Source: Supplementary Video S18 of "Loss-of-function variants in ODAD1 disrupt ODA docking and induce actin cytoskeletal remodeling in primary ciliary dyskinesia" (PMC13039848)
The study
The authors study patients with primary ciliary dyskinesia who carry variants in ODAD1, a gene for a component of the complex that docks outer dynein arms (the motors of motile cilia) onto the axoneme. They grow patients' nasal epithelial cells as air-liquid interface (ALI) cultures and examine the cilia, the multiciliated cells and the actin cytoskeleton.

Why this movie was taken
It belongs to a set comparing variant ALI cultures given an actin-depolymerizing drug or vehicle. This culture carries the ODAD1 splice-site variant c.-41-2A>C and received cytochalasin B (0.5 µg/mL, basolateral medium, 48 h from Day 12 of differentiation, then drug-free medium; analysis on Day 24). Video S17 is the DMSO control. Single panel, greyscale, no fluorescent marker; the methods describe high-speed DIC video microscopy at 255 frames per second, 60x objective, 37 °C, in M199 medium after mucus removal. Scale bar 20 µm. No clock is printed; the playback speed is not stated, and many frames in the file are repeats.

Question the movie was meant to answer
What is ciliary motility like in this variant culture after cytochalasin B treatment?

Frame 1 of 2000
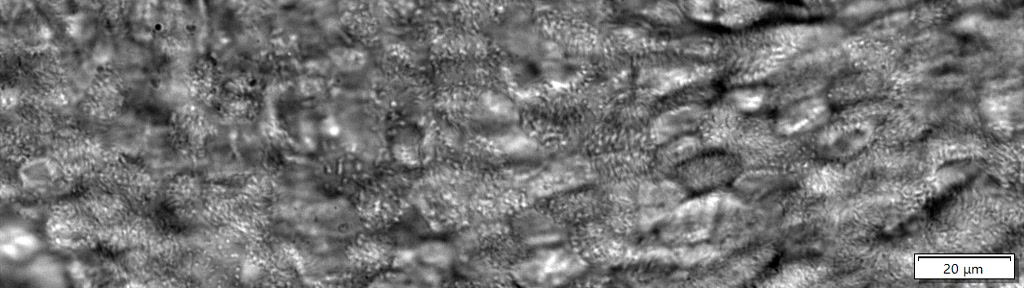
This is the apical surface of a nasal epithelium, seen from above, where multiciliated cells sit among secretory and other non-ciliated cells. A multiciliated cell normally carries a hundred or more motile cilia, each anchored by a basal body in an apical actin meshwork. Outer dynein arms, fixed along the axoneme by the docking complex that includes ODAD1, supply much of the force and set the beat frequency. When docking fails, inner arms alone usually leave cilia immotile or weakly twitching. The splice-site variant probably lowers ODAD1 supply, though how much is not visible here. Cytochalasin B caps actin filament barbed ends; a transient dose during differentiation could loosen the apical cortex and help basal bodies dock, giving more cilia, but it would not obviously restore dynein arms. The movie therefore tests whether any cilia present actually move.

In this frame the epithelium is confluent, and fine, dense stippling and short streaks cover many cell surfaces, consistent with extensive ciliation, although microvilli may contribute. Smoother polygonal patches, such as the one in the close-up, are probably non-ciliated cells. Well-resolved texture fits slow or still cilia, but a 255-per-second exposure could freeze beating ones too, so motility is undecided.

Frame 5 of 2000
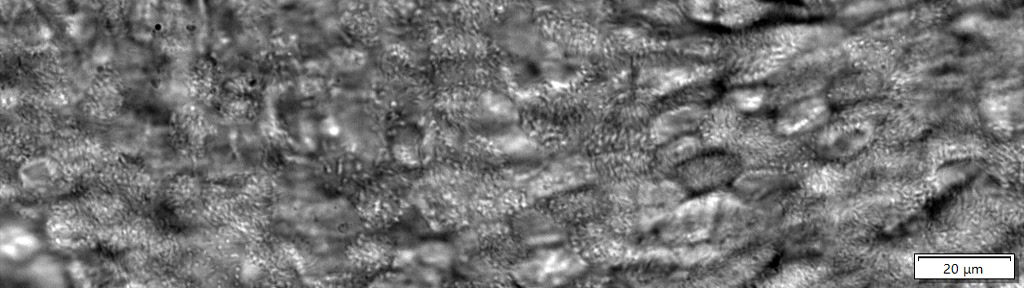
The cilia show no resolvable stroke over this interval. The same short streaks and bright points keep their places on the ciliated cells, including the tuft-like patch beside the smooth, ring-shaped cell, and the cell borders do not move. The slight differences in fine texture are no larger than frame-to-frame flicker.

This stillness fits cilia that lack outer-arm force, but the interval is short. The two frames are separate recordings, so at least 4 ms and at most about 16 ms has passed, against roughly 60 to 120 ms for a healthy airway beat at 37 °C. Even so, in the healthy control culture of the same study, filmed and exported the same way, the surface texture has already changed clearly over the same step, whereas here it is almost identical. Ordinary beating across the field is therefore already unlikely. A longer interval is needed to separate immotile cilia from slow or weakly twitching ones.

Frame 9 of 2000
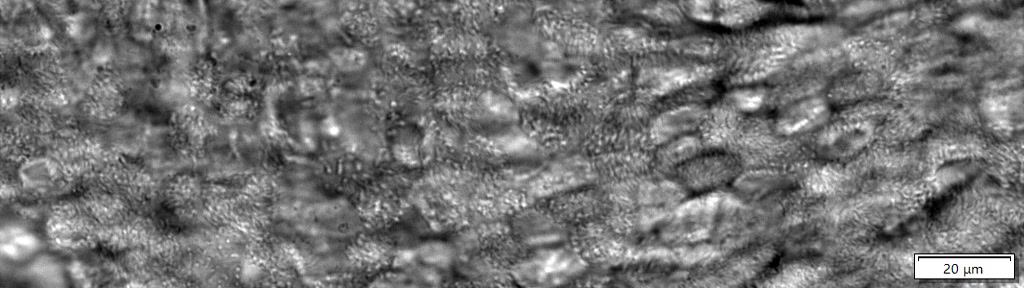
The cilia still show no resolvable stroke. Beside the dark furrow at a cell boundary, the fine parallel streaks, probably cilia lying side by side, keep their spacing and direction, and the bright points on the neighbouring ciliated cells stay where they were. The small contrast changes are no larger than flicker and do not travel across a cell, as a coordinated beat would.

Even in this patch, where the image differs most, there is no sign of a twitching tuft. This adds to the case for still or very slow cilia, as expected if outer dynein arms are poorly docked. It says nothing about whether cytochalasin B changed motility: that needs the vehicle culture, and only about 8 to 31 ms has passed since the start, still a fraction of one normal beat and far too little to reveal a slow one.

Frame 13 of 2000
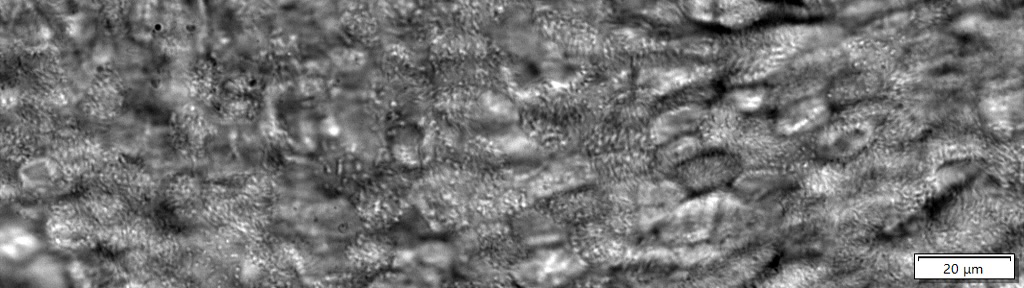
The cilia again show no resolvable stroke. On the ciliated cells around the dark depression between them, the parallel streaks keep their direction and spacing. The brightest points also stay in place, and no tuft sweeps or bends. A few points and one thin curved line beside a smoother cell change slightly in contrast without clear displacement. The whole field shakes by a few hundredths of a micrometre at about this time, which is enough to explain it, so I would not call it a twitch.

This patch is a different group of cells from the last one, so the stillness is not peculiar to a single cell. At full recording speed about 47 ms has now passed, well over a third of a beat in the healthy control culture, whose surface texture changes strongly over the same number of frames while this one does not. That argues against ordinary beating and fits cilia that formed but generate little force, as expected if outer arms are poorly docked. Slow beating remains possible, and any effect of cytochalasin B is unresolved.

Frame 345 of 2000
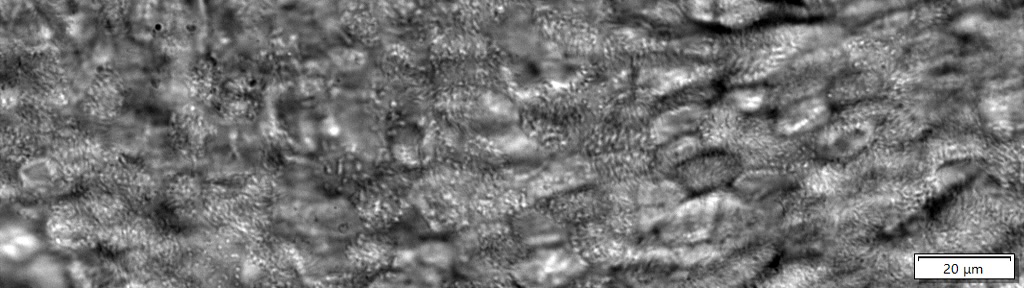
Most cilia remain still over this much longer interval. Beside the pale-rimmed, smooth cell, the same parallel streaks and bright points keep their arrangement on neighbouring ciliated cells, and no tuft sweeps or bends together. Between two densely stippled cells elsewhere, however, one small dark point, probably a single cilium tip or a particle riding on one, swings back and forth over about 1.5 to 2 µm. It completes between two and three sweeps here, about two per second if every frame is newly recorded.

The stillness elsewhere is now strong evidence: at least a third of a second, and about 1.3 s at full speed, covers several normal beats. The exception fits weak residual force. Other ODAD1 patients have mostly immotile cilia with a few that beat stiffly (PMC8835943), and one splice-site patient averaged 0.78 Hz (PMC10651219). Probably most axonemes here lack enough docked outer arms, while inner arms or a few remaining outer arms drive a rare cilium.

Two micrometre-sized spots on smooth, probably secretory cells, one of them the ring-shaped bulging cell, also darken abruptly. This could be single granules discharging, though a moving vesicle would look similar.

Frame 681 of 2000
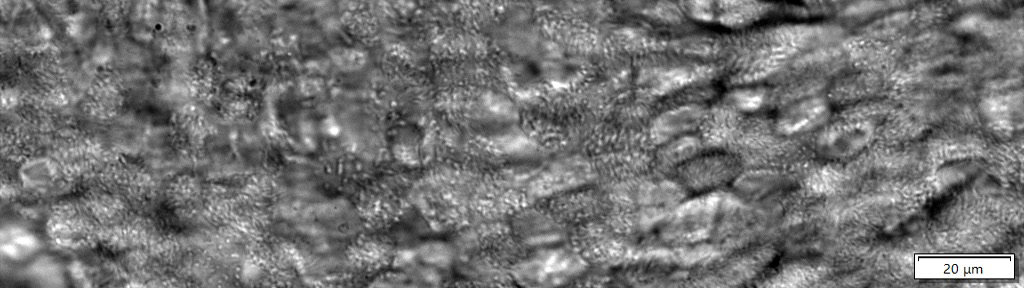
The great majority of cilia are in the same state as before: no tuft bends, sweeps or changes direction. On the cells around the bright, smooth bulges, the row of bright points along a cell edge, probably cilium tips or clustered shafts, and the fine streaks of the neighbouring cells keep their positions.

The isolated moving point between two stippled cells keeps swinging at about the same slow rate, so it is a sustained oscillation and not a passing jolt. Several cells away, another spot on a ciliated cell begins a slow excursion of a fraction of a micrometre late in the interval. Such rare movements are uncoordinated with their neighbours and would move little fluid.

The persistence of everything else over a second long interval argues against a steady beat and against bursts shared by a whole cell. Poorly docked outer arms remain the likeliest cause. Low ATP or unhealthy cells could also stop cilia, but a cilium that keeps oscillating makes a culture-wide lack of ATP less likely. Some of the finest stippling may be microvilli, which would not beat anyway. Cytochalasin B has not given most cilia a visible beat.

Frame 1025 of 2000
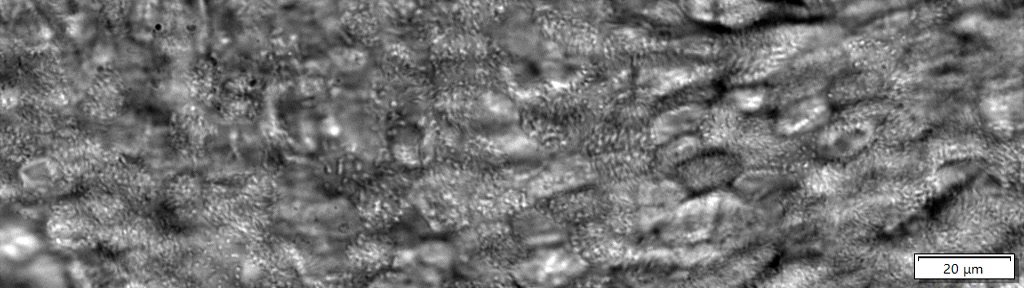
Most cilia are still not beating in any visible way. Near the edge of the field, in a group of cells not examined closely until now, the clustered bright points on one cell and the fine parallel streaks on its neighbours keep their positions and spacing. The short bars along the rim of the smooth, bulging cell also stay put.

The lone oscillating point makes about three more slow sweeps, and the second moving spot completes its excursion and returns, so residual movement is real but confined to a few isolated sites. Stillness in yet another group of cells makes a local patch of inactive cells less likely and fits a defect shared across the culture, probably too few docked outer arms. Such a surface would have almost no ciliary drive to move mucus, however many cilia cytochalasin B may have helped to form.

Soon after the last note, a spot about 1 µm wide beside the large bulging smooth cell darkens abruptly, and so does one on a smooth patch farther away. Mucin granules are about this size and fuse at a low basal rate (PMC3776272), so these are probably secretory discharges, although nothing here labels a granule.

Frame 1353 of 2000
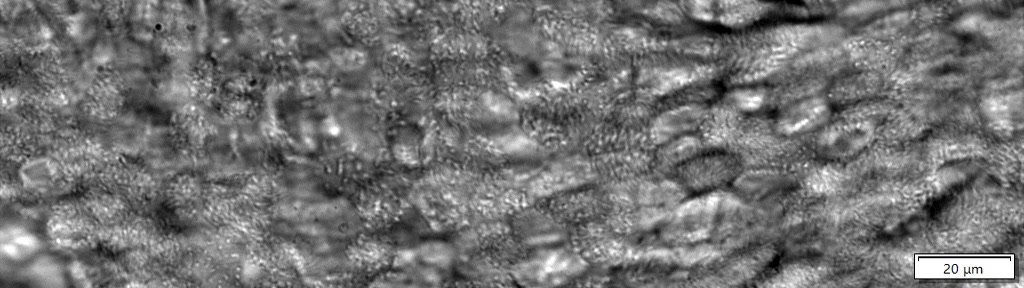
Almost all cilia remain without a visible beat. Around the dark furrow near the edge of the field, the streaks on each cell keep their spacing and angle across closely spaced moments as well as over the long interval, so neither a stroke nor a slow change in posture is evident. The isolated oscillating point goes on sweeping, with less even timing than before.

The clearest event is in a smooth cell. At the tapered end of a pale cell beside the dark furrow, next to the large bulging cell, a bright feature a little over 1 µm wide vanishes around frame 1265, mostly within about 0.2 s, and does not return. A granule fusing with the apical membrane and losing its dense contents would do this. It is a likely reading, not a shown one, and it would mean the secretory cells are active while the cilia are not.

The streaks, probably cilia lying side by side, run roughly parallel within one cell but at a different angle on its neighbour. In other ciliated epithelia, flow helps align basal bodies, and apical actin helps space and orient them. Missing flow or the earlier cytochalasin B could leave neighbours poorly aligned, but still cilia can lean, and the curved surfaces could also change the angle.

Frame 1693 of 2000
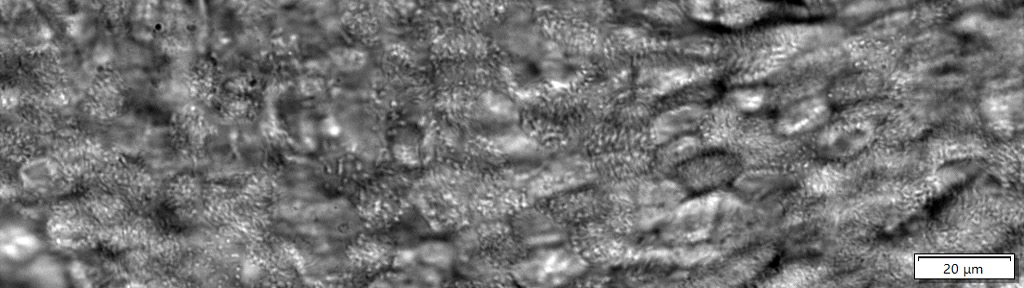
Nearly all cilia remain without a visible beat. Around the two bright, smooth bulging cells, probably non-ciliated, the bright points along neighbouring cell edges and the fine streaks between them keep their positions, both across closely spaced moments and since the previous note. The movie has now covered at least 1.7 s, and about 6.6 s at full speed, time for many normal beats. Only the isolated point between stippled cells keeps its slow sweep, and the spot that moved earlier makes another brief excursion and returns.

Three more micrometre-sized spots darken abruptly, one of them again close to the large bulging cell. Repeated events around the same smooth cell fit a secretory cell releasing granules one at a time, though they cannot be told here from vesicles leaving focus.

The cells also keep their borders and show no blebbing or detachment, which argues weakly against acute damage as the cause of the stillness. If most of this texture is cilia, the surface is ciliated yet nearly immotile. Poor axonemal force would explain that, but stillness does not show whether cilium number is normal, so any gain from cytochalasin B cannot be judged here.

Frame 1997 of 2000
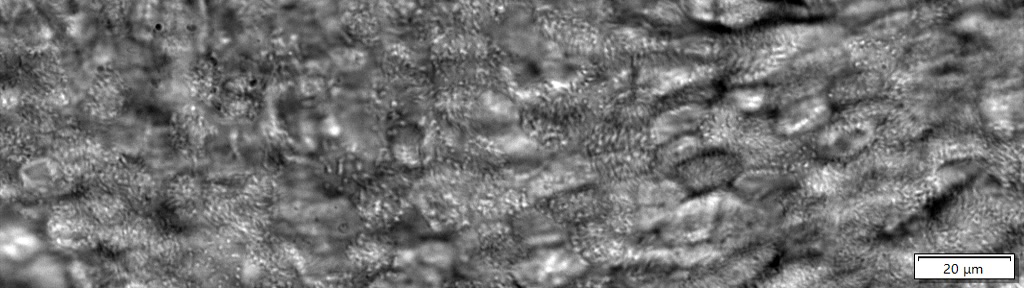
The epithelium ends the movie as it began, with almost every cilium lacking a visible beat. Around the two smooth, bulging cells, the oblique rows of streaks and the beaded edge of the neighbouring ciliated cell keep their spacing and angle, both since the last note and across the closely spaced final moments. The isolated point is still sweeping slowly, having continued from start to finish.

Spots about 1 µm wide darken abruptly on the ring-shaped bulging cell, which had a similar event early in the movie, at the border of the bright bulging cell beside it, and on the large bulging cell. These are probably further granule discharges from secretory cells.

For this field, the answer is that the variant culture shows no ordinary or coordinated ciliary beating after cytochalasin B, only rare, isolated, slow movements. This is what too few docked outer arms would probably produce: remodelling the actin cortex could help place basal bodies without supplying motors to the axoneme. Whether the drug added cilia needs counts against the DMSO control, and dynein loss needs staining or electron microscopy.

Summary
Multiciliated airway cells move mucus when dynein arms bend the axonemes of cilia anchored in an apical actin meshwork. ODAD1 helps dock the outer arms, which supply much of the force. In this variant culture, fine streaks and points, probably cilia mixed with some microvilli, cover most cells around smoother, probably non-ciliated ones. From frame 1 to frame 1997 the texture of nearly every cell stays the same, without steady beating, a shared burst or a travelling wave. The healthy control culture, filmed and exported the same way, loses much of its fine texture pattern within 12 frames and beats at about 8.4 Hz if every frame is new. At that speed this movie lasts 7.8 s; all sampled frames differ, so it covers at least 2 s. A few isolated points do move slowly, the clearest swinging 1.5 to 2 µm about 16 times, near 2 Hz. Micrometre-sized spots, many on or beside smooth cells, also darken abruptly, at least 14 times, probably granule discharges. The likeliest cause of the stillness is poor outer-arm docking, which is not shown directly.

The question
After cytochalasin B, this variant culture shows no ordinary or coordinated beating, only rare, slow residual movement. For this field the movie answers clearly: a beat-frequency search finds rhythm across about 95% of the healthy control and almost none here. The vehicle culture in Video S17 also lacks ordinary beating and has a few isolated points that shift slowly, so the drug has not visibly restored motility. With one field of each, small differences in residual movement cannot be judged. The movie does not show whether the drug changed cilium number, which needs counts, or whether missing outer arms cause the stillness.

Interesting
First, residual movement is present but very sparse. One point between two stippled cells sweeps back and forth throughout, while others move less regularly or only now and then. In other ODAD1 patients a few cilia beat stiffly among immotile ones (PMC8835943), and splice-site products can keep partial function (PMC10651219). Rare cilia with some docked outer arms, or inner arms alone, could drive this. I am sure of the movement, less sure that each point is a cilium and not an attached particle. Dynein and ODAD1 staining of the same cells would test it.

Second, spots about 0.8 to 1.6 µm wide darken abruptly and often recover only partly, several of them on or beside the same smooth bulging cells. Mucin granules are about 1 µm and fuse at a low basal rate (PMC3776272), so secretory cells may be releasing mucus onto a surface that cannot clear it. Similar events occur in the vehicle culture, so they are not evidently a drug effect. Vesicles leaving focus or cilia changing position remain possible. Labelled granules and MUC5AC staining would tell.

Third, streaks run roughly parallel within some cells but at different angles in neighbours. Cells may be poorly aligned because they lack flow, or because actin was disturbed earlier. I am unsure, since still cilia can lean and the surface is curved. Staining basal feet and rootlets in drug-treated, vehicle and control cultures would test it.

